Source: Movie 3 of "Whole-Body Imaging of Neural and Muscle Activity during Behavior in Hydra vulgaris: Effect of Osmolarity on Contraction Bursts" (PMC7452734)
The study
The authors film whole, transparent Hydra, a small freshwater cnidarian, under different conditions (osmolarity and temperature of the medium, amount of food, body size). They score behaviour and, in separate transgenic animals, measure calcium activity in neurons or in muscle cells.

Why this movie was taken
It is the example of neural imaging in control medium (standard Hydra medium, about 5 mOsm/l), with no experimental challenge. The animal expresses the calcium sensor GCaMP6s in the neurons of the entire nerve net (shown in grey, brighter when calcium rises). It is mounted between two coverslips separated by a 100-200 µm spacer, so it can move but is somewhat compressed. Single panel, wide-field fluorescence on a dissecting microscope, room temperature (about 23°C). Recorded at 2 Hz and sped up 20-fold; the printed clock runs from 0 to 500 s. Scale bar 500 µm.

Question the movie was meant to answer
When and where does calcium signal change in the neurons of the animal, and how does this relate in time to its body shape and movements?

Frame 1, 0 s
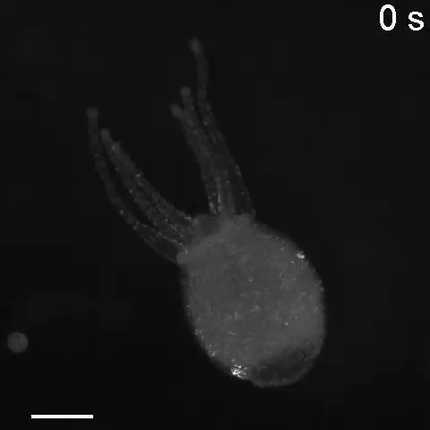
Hydra is a hollow tube of two epithelial layers, with tentacles around the mouth at one end and an adhesive foot at the other. Its epithelial cells are also its muscle: ectodermal fibres run lengthwise and shorten the body, while endodermal fibres run around it and narrow it, working against the fluid in the gut. A diffuse nerve net with no brain drives them. In earlier imaging, separate networks fired with different acts: contraction burst (CB) neurons with shortening, and rhythmic potential neurons with elongation (RP1) or radial contraction (RP2). Fresh water also enters the tissue by osmosis and must be expelled, and contractions probably help. With GCaMP6s in the neurons, this unchallenged animal should show which calcium changes accompany which movements.

The animal now has a short, broad trunk, about 1.4 by 1.1 mm, so it is contracted, fluid-filled, or both, with compression adding to the width. Its tentacles remain extended, so they are not sharing in a full contraction. Scattered neurons show as faint points along the tentacles and trunk, and a tight cluster near the aboral end is brightest, possibly foot neurons. The diffuse trunk glow may be out-of-focus neurons; one frame cannot separate firing from resting fluorescence.

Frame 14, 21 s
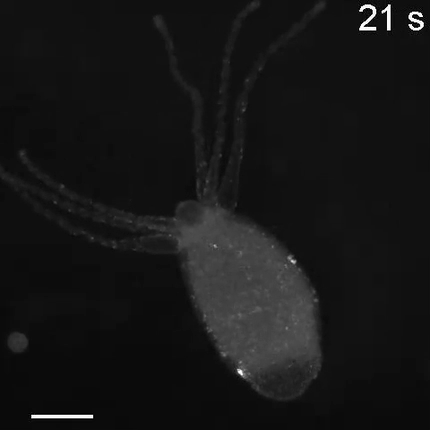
The animal is relaxing out of its shortened state: the trunk lengthens from about 1.4 to 1.7 mm while narrowing from about 1.1 to 0.9 mm. Lengthening with narrowing fits reshaping around a nearly constant volume of gut fluid rather than emptying. Probably the lengthwise ectodermal fibres let go while the circular endodermal fibres squeeze. The tentacles elongate and spread at the same time, and the domed hypostome emerges between their bases. Most of this happens in the first 15 s, then it slows.

No flash across the trunk net accompanies it, as expected if CB neurons are quiet during extension. RP1 activity may be driving it, but no synchronous RP1 signal is visible. One neuron-sized spot below the tentacles is bright from 15 s onward, either from raised calcium or because it moved into view.

The brightest cluster lies on the flank above the dimmer aboral end, so my suggestion of foot neurons now looks less likely; its tightening may simply follow the narrowing tissue.

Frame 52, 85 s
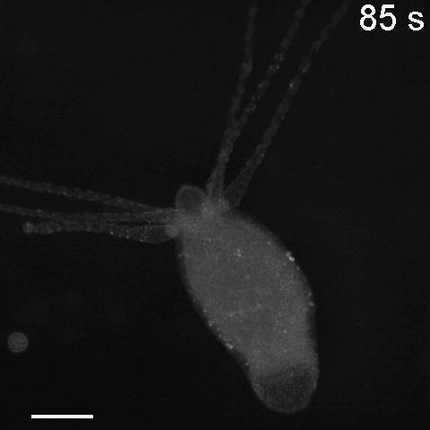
The animal keeps extending, but more slowly: it gains roughly 0.2 mm in 64 s, the hypostome protrudes further, and a waist appears above the rounded aboral end. The circular endodermal fibres are probably tightening there, displacing gut fluid into the rest of the trunk. No wave of calcium crosses the trunk net and no shortening interrupts the extension, so a contraction burst is still absent.

The tentacles act one by one. Between 61 and 63 s, one shortens abruptly and curls toward the mouth while its neighbours stay long. It has uncurled by 65 s, though it is still short, and by 68 s a second tentacle has folded back on itself; both then lengthen again over the next 10-15 s. Such independence points to local control of each tentacle's longitudinal ectodermal fibres, with retraction much faster than re-extension. Bright points at the curled tip could be neurons firing or neurons crowded by shortening.

The lower-flank cluster fades between 21 and 43 s, from falling calcium or from leaving focus as the waist forms. Increased image grain makes the later dimming of other points uncertain.

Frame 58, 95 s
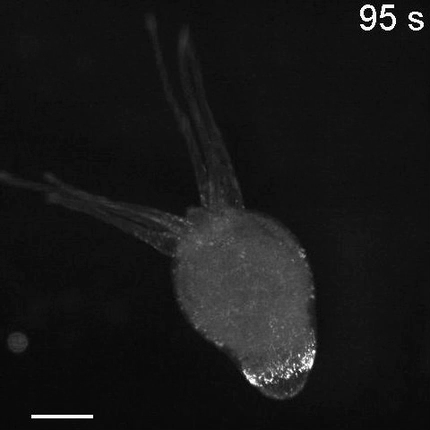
The animal switches from extending to contracting, probably at the start of a contraction burst. Neurons around the lower peduncle, just above the dim basal disc, brighten together between 88 and 90 s, before most of the shape change. By 90 s the body has shortened only about 3%; it then shortens from about 2.0 to 1.7 mm and widens from about 0.9 to 1.1 mm by 95 s, while the hypostome flattens. Calcium rising ahead of most of the movement fits CB neurons exciting the lengthwise ectodermal fibres, with the retained gut fluid bulging the trunk, although the first small shortening already appears in the same frame as the signal. The band dims partly at 91 s and returns brighter at 93 s, so the neurons probably fire more than once; tissue shortening also crowds them into a tighter band.

Unlike the earlier one-by-one curling, all visible tentacles shorten together, most clearly from 93 s, as points brighten near their bases. The mid-trunk net shows little brightening, so its part in this burst remains unclear. In other animals the peduncle circuit alone fires the first spike of a burst and the body-column circuit joins afterwards (PMC8144215).

The fading flank cluster seen earlier lay at one edge of this band, so it may have been the same population, possibly recovering from a burst before the recording began.

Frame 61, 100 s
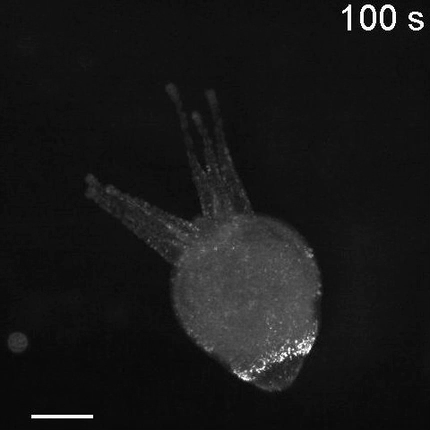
The contraction burst continues and now pulls hardest on the tentacles. They lose about a third of their length in 5 s (longest about 1.6 to 1.1 mm), while the trunk shortens only about 10% (roughly 1.65 to 1.5 mm) and rounds out to about 1.2 mm wide. All the tentacles shorten together and stay fairly straight, so their lengthwise ectodermal fibres are probably receiving a shared command, with the trunk bulging around its retained fluid.

The peduncle neurons have stayed bright for about 10 s. That favours repeated CB firing over a single pulse, although slow GCaMP6s decay and frames over a second apart hide individual pulses. Their band narrows as the tissue shortens, crowding the cells, while the basal disc beyond it stays dim.

More neurons become visible along the tentacles from 96 s, from raised calcium, crowding or better focus. The mid-trunk net is only slightly more speckled, so its part remains unresolved.

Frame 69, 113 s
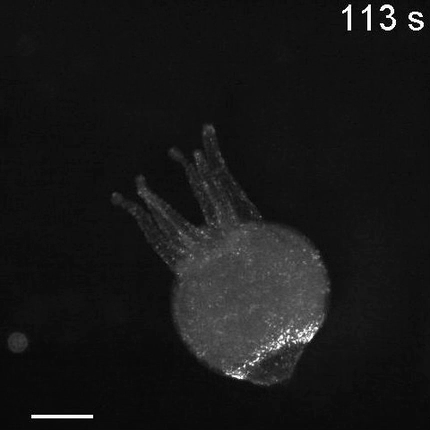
The contraction burst continues, but shortening is slowing as the animal nears a compact ball. The trunk loses another 10% of its length (about 1.5 to 1.3 mm) in 13 s, against 5 s for a similar loss before, and widens slightly to about 1.25 mm. Resistance from retained gut fluid and tissue already shortened could limit it, as could weaker drive. The peduncle gathers into a short, blunt cone against the trunk.

The peduncle neurons stay bright, now for over 20 s. Such persistence strengthens the case for repeated CB firing, though separate pulses still cannot be resolved. Their band spreads across a wider base as the trunk bulges, so its longer outline need not mean newly recruited cells.

The tentacles keep shortening together but unequally, by about 15-40%. One bends near its thin distal end by 105 s while its base thickens, so local differences in muscle tension probably modify the shared command. The mid-trunk net shows no clear, sustained brightening.

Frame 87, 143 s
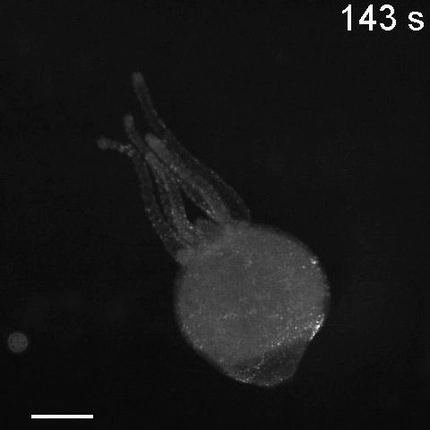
The contraction burst is winding down in pulses. The peduncle neurons are still steadily bright at 118 s, but from about 123 s their signal flickers: the whole band dims, then brightens again near 127, 130, 135 and 140 s, each return reaching a lower level or close to it. By 143 s most of it has faded, apart from a patch on one flank. The trunk and peduncle change shape only slowly meanwhile, and the bright flank neurons do not flicker with the band, so neither crowding nor focus explains it. Repeated, weakening CB firing is the better reading, although frames 1.7 s apart may miss pulses and cannot give their true rate.

The trunk remains nearly a ball, narrowing by only about 5%. The intermittent CB drive may be helping to hold this shape, since the foot does not yet move away from the head.

The tentacles recover first. The longest grows steadily from about 0.85 to 1.5 mm, starting while peduncle neurons are still bright, so tentacle muscle is no longer following that drive. Another tentacle's tip becomes kinked and beaded from about 130 s, probably through local contraction. No trunk-wide flash accompanies this re-extension.

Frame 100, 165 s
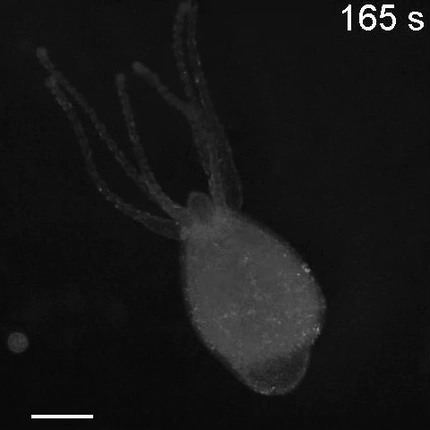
The contraction burst was not quite over: the peduncle neurons brighten together once more at 146 s, then dim by 150 s, probably from a last CB firing in the weakening series. The trunk barely shortens in response, perhaps because its lengthwise fibres were already near their limit, but the foot does not start moving away from the head until the pulse has passed. A fade within about 4 s also shows that slow GCaMP6s decay alone cannot explain the earlier signal lasting over 20 s, which supports repeated firing.

With no further flash visible, the trunk re-extends, most clearly from 153 s, lengthening from about 1.4 to 1.6 mm and narrowing from about 1.25 to 1.05 mm, while the hypostome re-emerges. Gut fluid is probably being moved back into a longer tube. The tentacles keep elongating through the pulse, and the kinked one straightens, so this late drive does not visibly engage their muscle. Scattered trunk neurons stand out without synchrony, so RP1 activity remains unresolved.

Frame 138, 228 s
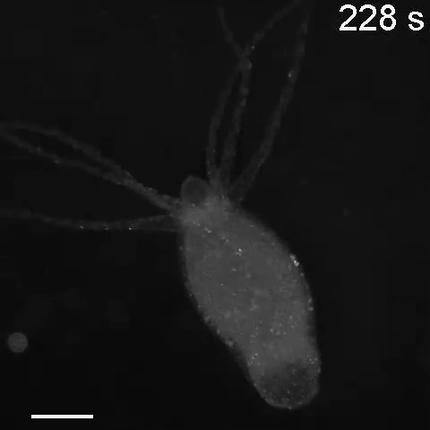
The animal stays in its extension phase, with no contraction burst in the frames sampled since the late pulse at 146 s. The trunk lengthens from about 1.6 to 1.8 mm and narrows from about 1.05 to 0.9 mm, while the shoulder overhanging the peduncle smooths into a tapering stalk. Circular endodermal fibres are probably squeezing gut fluid along as the longitudinal fibres relax. The peduncle neurons show no joint brightening, supporting their link to shortening rather than lengthening.

Below the tentacles, a few neurons become visible as a row: one by 175 s, several by 196 s. The upper one later dims while a lower one becomes brightest. This could be unsynchronised calcium activity, or tissue moving into focus as it stretches. The flank pair stays bright throughout, so high resting fluorescence is also possible. Neither resolves RP1 activity.

The tentacles extend and sweep separately: at least one folds near the mouth at 206 s, others bend sideways at 218 s, and all are long again by 228 s, again suggesting local muscle control.

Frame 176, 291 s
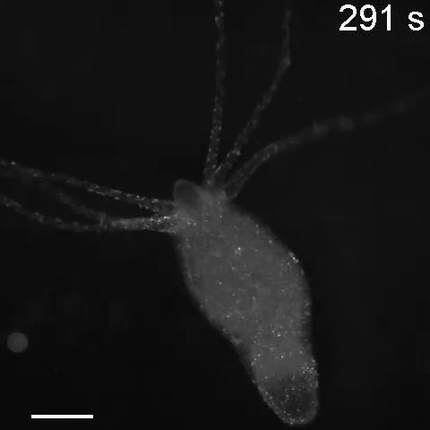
The animal is still in its extension phase: the body lengthens from about 1.8 to 2.0 mm, mostly in the lower half, where the rounded peduncle draws out into a narrower, tapered stalk. Circular endodermal fibres there are probably squeezing gut fluid toward the trunk, which stays about 0.9 mm wide.

From about 270 s, and most clearly by 281-291 s, many more neurons stand out along several tentacles, at their bases and around the peduncle. The tentacles stay long, so crowding by shortening is unlikely. Calcium may be rising, but fine points sharpen over much of the animal, so better focus is also possible. Unlike the earlier burst, the peduncle neurons show a scattered increase with no accompanying shortening, so this is not clear CB firing.

The bright neuron below the tentacles barely changes over these 63 s, favouring high resting fluorescence over transient activity in that cell. The tentacles keep moving separately: one arches at 250 s and another bends toward the foot at 281 s, and both later reorient.

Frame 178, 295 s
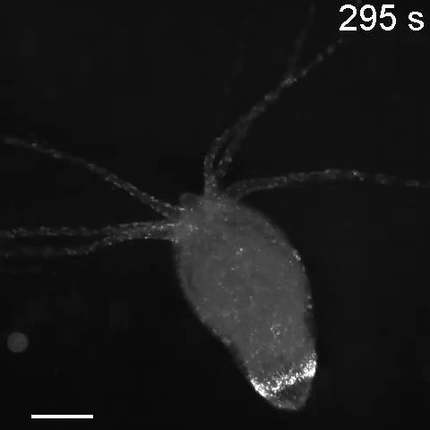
The animal stops extending and probably starts a second contraction burst, about 200 s after the first began. Between 291 and 293 s, the neurons around the lower peduncle brighten together into a nearly complete band, in the same place as before. The tissue has shortened only about 5% by then, so crowding cannot explain the jump. Joint CB firing is the better reading, and it looks quite unlike the scattered brightening seen just before.

By 295 s the body is about 10% shorter, mostly unchanged in width at the foot but rounder through the trunk, and the hypostome has sunk back. The lengthwise ectodermal fibres are probably pulling against the retained gut fluid. The band is still bright, while the mid-trunk net and basal disc show no matching flash.

The tentacles swing and bend but remain long. In the first burst their joint shortening also followed the peduncle signal by a few seconds, so any shared command to them may not yet have taken effect.

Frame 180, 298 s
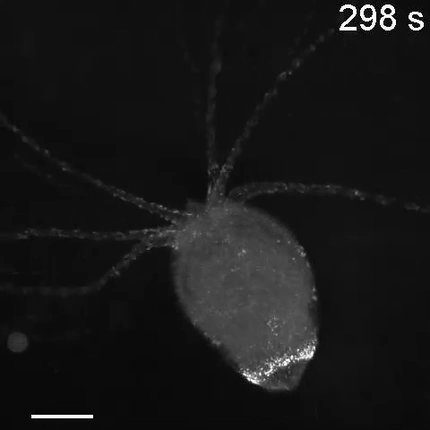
The second contraction burst continues, and its shortening is strongest near the firing neurons. The body loses another 10% or so of its length in about 3 s (roughly 1.9 to 1.7 mm) and widens slightly to about 1.0 mm. Using recognisable neurons as landmarks, the tissue between a lower-trunk cluster and the peduncle band shortens by about a fifth, while the mid-trunk shortens by less than a tenth. The longitudinal ectodermal fibres may be driven hardest there, or the narrow stalk may simply resist less than the fluid-filled trunk. The foot moves toward a nearly stationary head, so it is probably not firmly attached.

The peduncle neurons remain bright and their band becomes thinner, as expected if shortening crowds them. No matching flash appears in the trunk net.

The tentacles swing apart but do not visibly shorten: distances from their bases to bright points barely change. By this delay in the first burst they were already retracting, so peduncle CB firing probably does not recruit tentacle muscle at a fixed lag.

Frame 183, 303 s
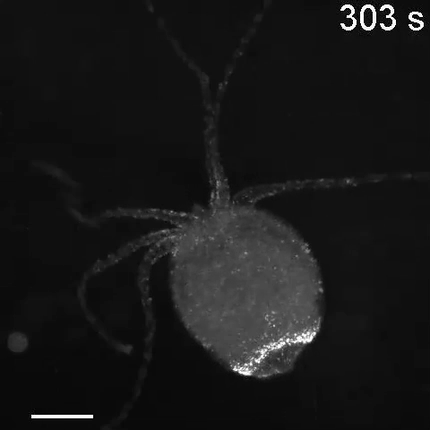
The second contraction burst continues, and shortening now reaches further up the trunk. The body loses another 10% or so of its length in 5 s (roughly 1.7 to 1.5 mm), more slowly towards the end, and rounds out to about 1.2 mm wide as the retained gut fluid is displaced sideways. The lower trunk still shortens most, by about a quarter between its neuron cluster and the peduncle band, but the mid-trunk now shortens by about 15%. The longitudinal fibres there have probably joined in, although no joint flash marks the trunk net.

The peduncle neurons have stayed bright for about 10 s, again longer than the single late pulse at 146 s, which favours repeated CB firing.

The tentacles still do not shorten together. Three on one side bend towards the foot or fold sharply, two others come to lie side by side at their bases, and most remain long. At this stage of the first burst they had lost a third of their length, so tentacle muscle probably needs additional drive or differs in readiness.

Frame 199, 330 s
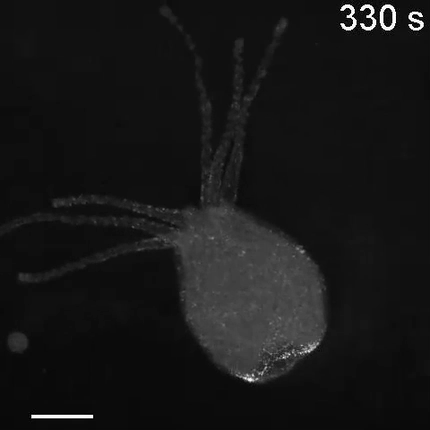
The second contraction burst passes its peak and winds down in pulses. The peduncle neurons are bright until about 313 s, then flicker: the whole band dims and brightens again near 316, 321, 325 and 328 s, each return weaker than the last. The tissue changes shape only slowly and flank neurons do not flicker with the band, so crowding and focus cannot explain this; repeated, weakening CB firing probably does, although frames 1.7 s apart cannot give its true rate.

The body keeps shortening slightly until about 315 s, by some 5% beyond its length at 303 s, then begins to lengthen from about 318 s, while the neurons are still pulsing. The trunk changes from a ball to a pear as its upper part narrows below the tentacles and the lower part stays nearly 1.2 mm wide. Weakening CB drive may let the lengthwise fibres relax as circular endodermal fibres squeeze gut fluid footward, although tilting could contribute.

Several tentacles now straighten and shorten, some by about a fifth, while one remains long. Retraction so long after CB onset supports a variable coupling between peduncle activity and tentacle muscle. No joint flash crosses the trunk net.

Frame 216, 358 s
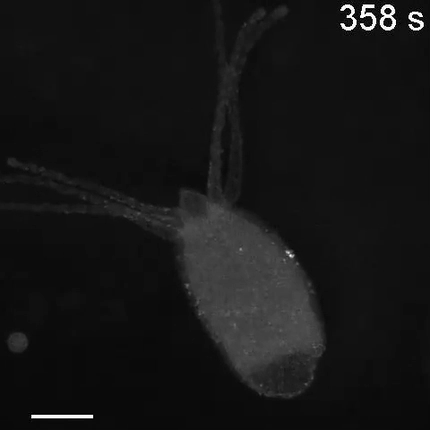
The second contraction burst was not finished at 330 s. After a low at about 331 s the peduncle neurons brighten together again at 335, 338 and 343 s, then lose their joint signal by 350 s. This is probably the last of the weakening CB firing. It does not shorten the body again, but it coincides with a pause in the re-extension already under way: between 335 and 347 s the length hardly changes and the upper trunk stops narrowing. The drive may be just strong enough to hold the lengthwise fibres against stretch.

Once the pulses stop, re-extension speeds up. The body grows from about 1.5 to 1.6 mm below the tentacles and narrows to about 0.95 mm as the hypostome protrudes. Lengthwise fibres are probably relaxing while circular endodermal fibres reshape the retained fluid. Most tentacles also lengthen after the signal falls.

The emerging peduncle is dark beside the glowing trunk despite its dense neurons, so my suggestion that the trunk glow is out-of-focus neurons weakens; gut or endodermal fluorescence is likelier. The flank pair looks brighter, from calcium or focus, while no synchronous RP1 signal appears.

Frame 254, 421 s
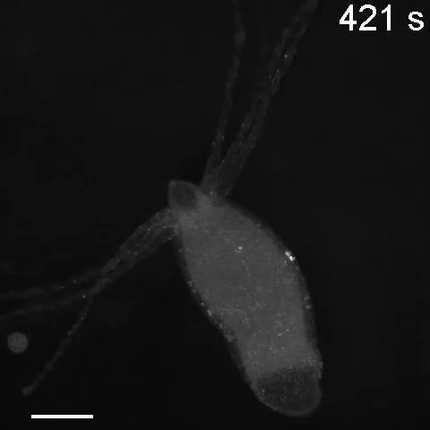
The animal remains in the extension phase that follows the second contraction burst, and most of the lengthening comes before about 390 s. The body below the tentacles grows from about 1.6 to 1.9 mm. The upper trunk stays about 0.9 mm wide while the lower trunk narrows from roughly 0.8 to 0.65 mm, giving the peduncle a waist. Circular endodermal fibres there are probably squeezing gut fluid headward, and the hypostome protrudes again. The peduncle neurons show no joint brightening, so CB neurons are probably quiet, as in the first extension.

Small points and short lines come and go around the bright upper-trunk neuron and lower down, without synchrony. They also appeared during the previous extension, so they may mark extension-related firing, or thin stretched tissue that is easier to resolve; RP1 remains unidentified. The flank pair stays bright throughout, favouring high resting fluorescence over a calcium transient.

The tentacles stay long but move separately: one arches toward the foot at 400 s, while those on the opposite side gradually swing footward.

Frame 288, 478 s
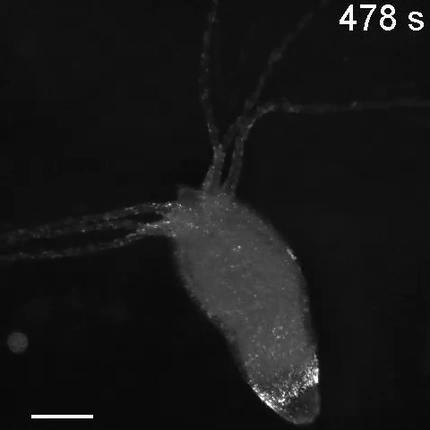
The animal starts a third contraction burst, about 185 s after the second began. The peduncle neurons are still dim at 476 s and form the familiar bright band at 478 s, while the basal disc and mid-trunk net show no matching flash. The body has shortened only about 5% by then and is still about 2 mm long, so crowding cannot explain the signal; joint CB firing is the better reading. The hypostome sinks in the same step, so with frames 1.7 s apart the signal and the very first movement cannot be put in order.

Until then extension had almost stalled, adding only about 0.05 mm. From about 450 s, scattered neurons in the lower trunk, peduncle and tentacle bases become easier to see, as they did before the second burst. Such recurrence hints at rising activity late in extension, but the flank pair dims meanwhile, so a focus shift remains possible.

Neurons at the bases of one tentacle group brighten gradually from about 472 s and more strongly at 478 s, together with the peduncle. In another study, neurons around the neck and tentacle base fired ahead of the rest of the body circuit at burst onset (PMC8144215), so these may be early members of the same drive. The tentacles swing headward but remain long, so no shared retraction is visible yet.

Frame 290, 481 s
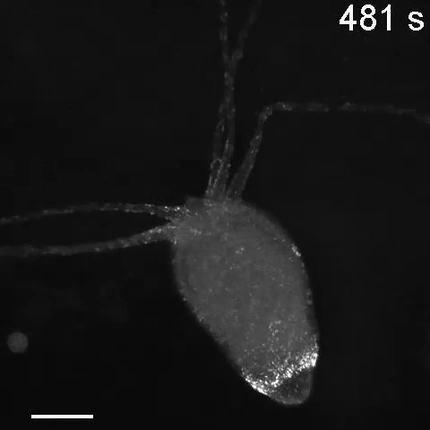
The third contraction burst is now under way. With the peduncle neurons still bright as a band, the body shortens from about 2.0 to 1.8 mm in 3 s. Most of the movement thus follows the joint brightening, as in the two earlier bursts, which supports CB firing driving the lengthwise ectodermal fibres.

Tissue between the lower-trunk neuron cluster and the peduncle band shortens by roughly 15%, against about 7% higher up the trunk, repeating the footward bias of the second burst. The displaced gut fluid probably spreads along the whole trunk: upper and lower parts both widen by about a tenth, and the waist disappears. The foot travels headward while the hypostome sinks, so again the foot seems not to be firmly attached.

The mid-trunk net and basal disc still show no joint flash. Tentacles sweep and bend, and two come to lie against each other, but none visibly shortens. Brightening at some tentacle bases just before this was therefore not followed by prompt retraction.

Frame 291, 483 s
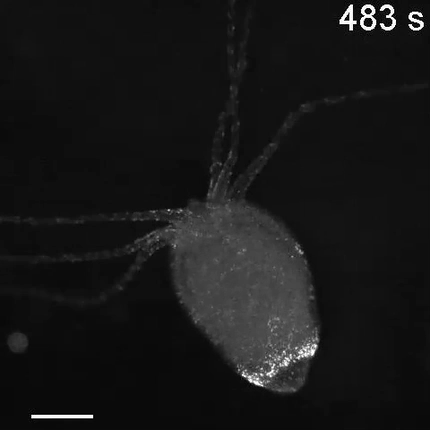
The third contraction burst continues at about the same pace: the body shortens another 6% or so in 2 s (roughly 1.8 to 1.7 mm) and widens by a few percent, as expected if the longitudinal ectodermal fibres pull against retained gut fluid. Shortening is still strongest near the foot. The tissue between the lower-trunk neuron cluster and the peduncle band loses nearly a fifth of its length, against about 6% between that cluster and the bright upper-trunk neurons, so the foot again moves toward an almost stationary head.

The peduncle neurons remain bright, at least 5 s into the burst, consistent with continued CB firing, though individual pulses are not resolved. The basal disc and mid-trunk net show no joint flash.

The tentacles change posture without visible joint retraction: a third one separates footward from the pair beside the trunk, and a sharply bent one opens into a smoother curve. As in the second burst, peduncle activity is not promptly coupled to tentacle shortening.

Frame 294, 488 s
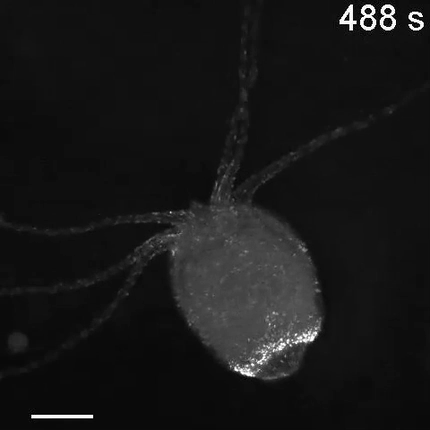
The third contraction burst continues, but shortening is slowing, as it did in the earlier bursts once the trunk rounded up. The body loses about 10% of its length in 5 s (roughly 1.65 to 1.5 mm), and the foot advances less at each step. Retained gut fluid probably resists further shortening as it bulges the trunk to nearly 1.2 mm wide, leaving the peduncle as a blunt cone below a new shoulder.

Tissue between the lower-trunk neuron cluster and the peduncle band shortens by about a fifth, against some 7% higher up, so the footward bias persists. The peduncle neurons have now stayed bright for at least 10 s, again favouring repeated CB firing, while shortening crowds them into a tighter band. The mid-trunk net and basal disc still show no joint flash.

The sharply curved tentacle straightens and those beside the trunk swing footward. Joint retraction is not evident, although tips outside the field could hide modest shortening.

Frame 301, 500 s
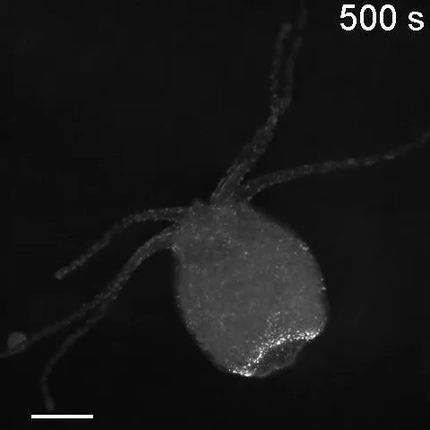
The third contraction burst has reached its mechanical plateau: the trunk stays about 1.2 mm wide and shortens by less than 5%, while the peduncle tucks in against it. The peduncle neurons begin to flicker as in the earlier bursts: their band dims by about a third between 490 and 495 s, flares again at 496 s, and drops to about half that level by 498-500 s, with the tissue barely changing shape. Separate CB pulses have probably started to show as firing slows, and they may be holding the shape against retained gut fluid. The recording ends too soon to tell whether the last dimming is a gap between pulses or the final fade.

The tentacles now retract late, as in the second burst. One shortens steadily by about a fifth between 490 and 500 s, and at least two others draw their tips into view, while another stays long. This supports variable, delayed coupling to peduncle activity.

In all three bursts peduncle calcium rises before most of the shortening, with onsets roughly 185-205 s apart. No joint flash marks the mid-trunk net, and RP1 and RP2 activity stay unidentified.

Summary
Hydra shortens with lengthwise ectodermal muscle and probably re-extends as that muscle relaxes and circular endodermal muscle squeezes the gut fluid, all under a nerve net with no brain. This unchallenged animal alternated slow extension with three contraction bursts. It began short and extended to about 2 mm by 85 s. Neurons around the lower peduncle then brightened together at 88-90 s, probably through CB firing, and the body shortened into a ball about 1.25 mm wide by 113 s. From about 123 s the signal broke into weakening pulses, the last at 146 s, and the foot then moved away from the head as the trunk re-extended, most clearly from 153 s. The second burst began at 291-293 s, pulsed from about 315 s and ended with pulses at 335-343 s; lengthening began near 318 s, paused during those last pulses and then sped up. The third began at 476-478 s and was still near full contraction, with the signal starting to pulse, at 500 s. Bulging with each shortening fits retained gut fluid. Tentacles bent and extended one by one, retracting together clearly only in the first burst.

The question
The movie answers partly. For contraction the answer is clear: calcium rises together in peduncle neurons just above the dim basal disc, within one frame and before most of the shortening (88-95, 291-295 and 476-481 s). It stays high while the body shortens (113, 303 and 488 s), then flickers in pulses while the body is compact or slowly relaxing (123-146, 315-343 and 490-500 s). It is absent during sustained extension (228 and 421 s). Neurons at the tentacle bases also brighten around burst onset, more weakly and less sharply. For elongation and tentacle movement the movie does not answer: scattered neurons brightened without synchrony, focus shifts could explain some of this, and RP1 and RP2 were never identified. Frames 1.7 s apart show that pulses exist but not their true rate, and cannot order the first pulse against the first small movement. Timing supports, but does not prove, that the neurons drive the muscle.

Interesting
1. Shortening was strongest near the peduncle, where the joint signal appeared, while the mid-trunk net showed no joint flash. In other animals the peduncle circuit fires alone at the first spike and the body-column circuit then joins it in synchrony (PMC8144215), so early drive may really be concentrated there, and later trunk firing may be hidden in the trunk glow. The narrow stalk may also simply resist less. In this paper's muscle movie, a different animal, ectodermal calcium rose along the whole trunk as contraction began. The bias is fairly certain in bursts two and three, its cause uncertain. Imaging neurons and muscle in the same animal, or ablating peduncle neurons, would test this.

2. Tentacles retracted within seconds in the first burst, but late and unequally in the second and third. The muscle movie also varies: tentacle muscle calcium followed the trunk's by tens of seconds in one burst and rose with it in the next. Known CB neurons are absent from the tentacles (PMC8144215), so these probably depend on a separate input or on their own state. Confidence is moderate, because tips left the field. Many bursts in a wider field, imaging tentacle neurons and muscle, would test it.

3. Late pulses (146 s, 335-343 s) caused little shortening, but re-extension waited or paused until they stopped. They may hold a compact body against stretch rather than shorten it. The pulses are certain and the pause in the second burst is clear, but two cases do not show cause. Muscle calcium imaging, or optogenetic stimulation at different body lengths, could test this.

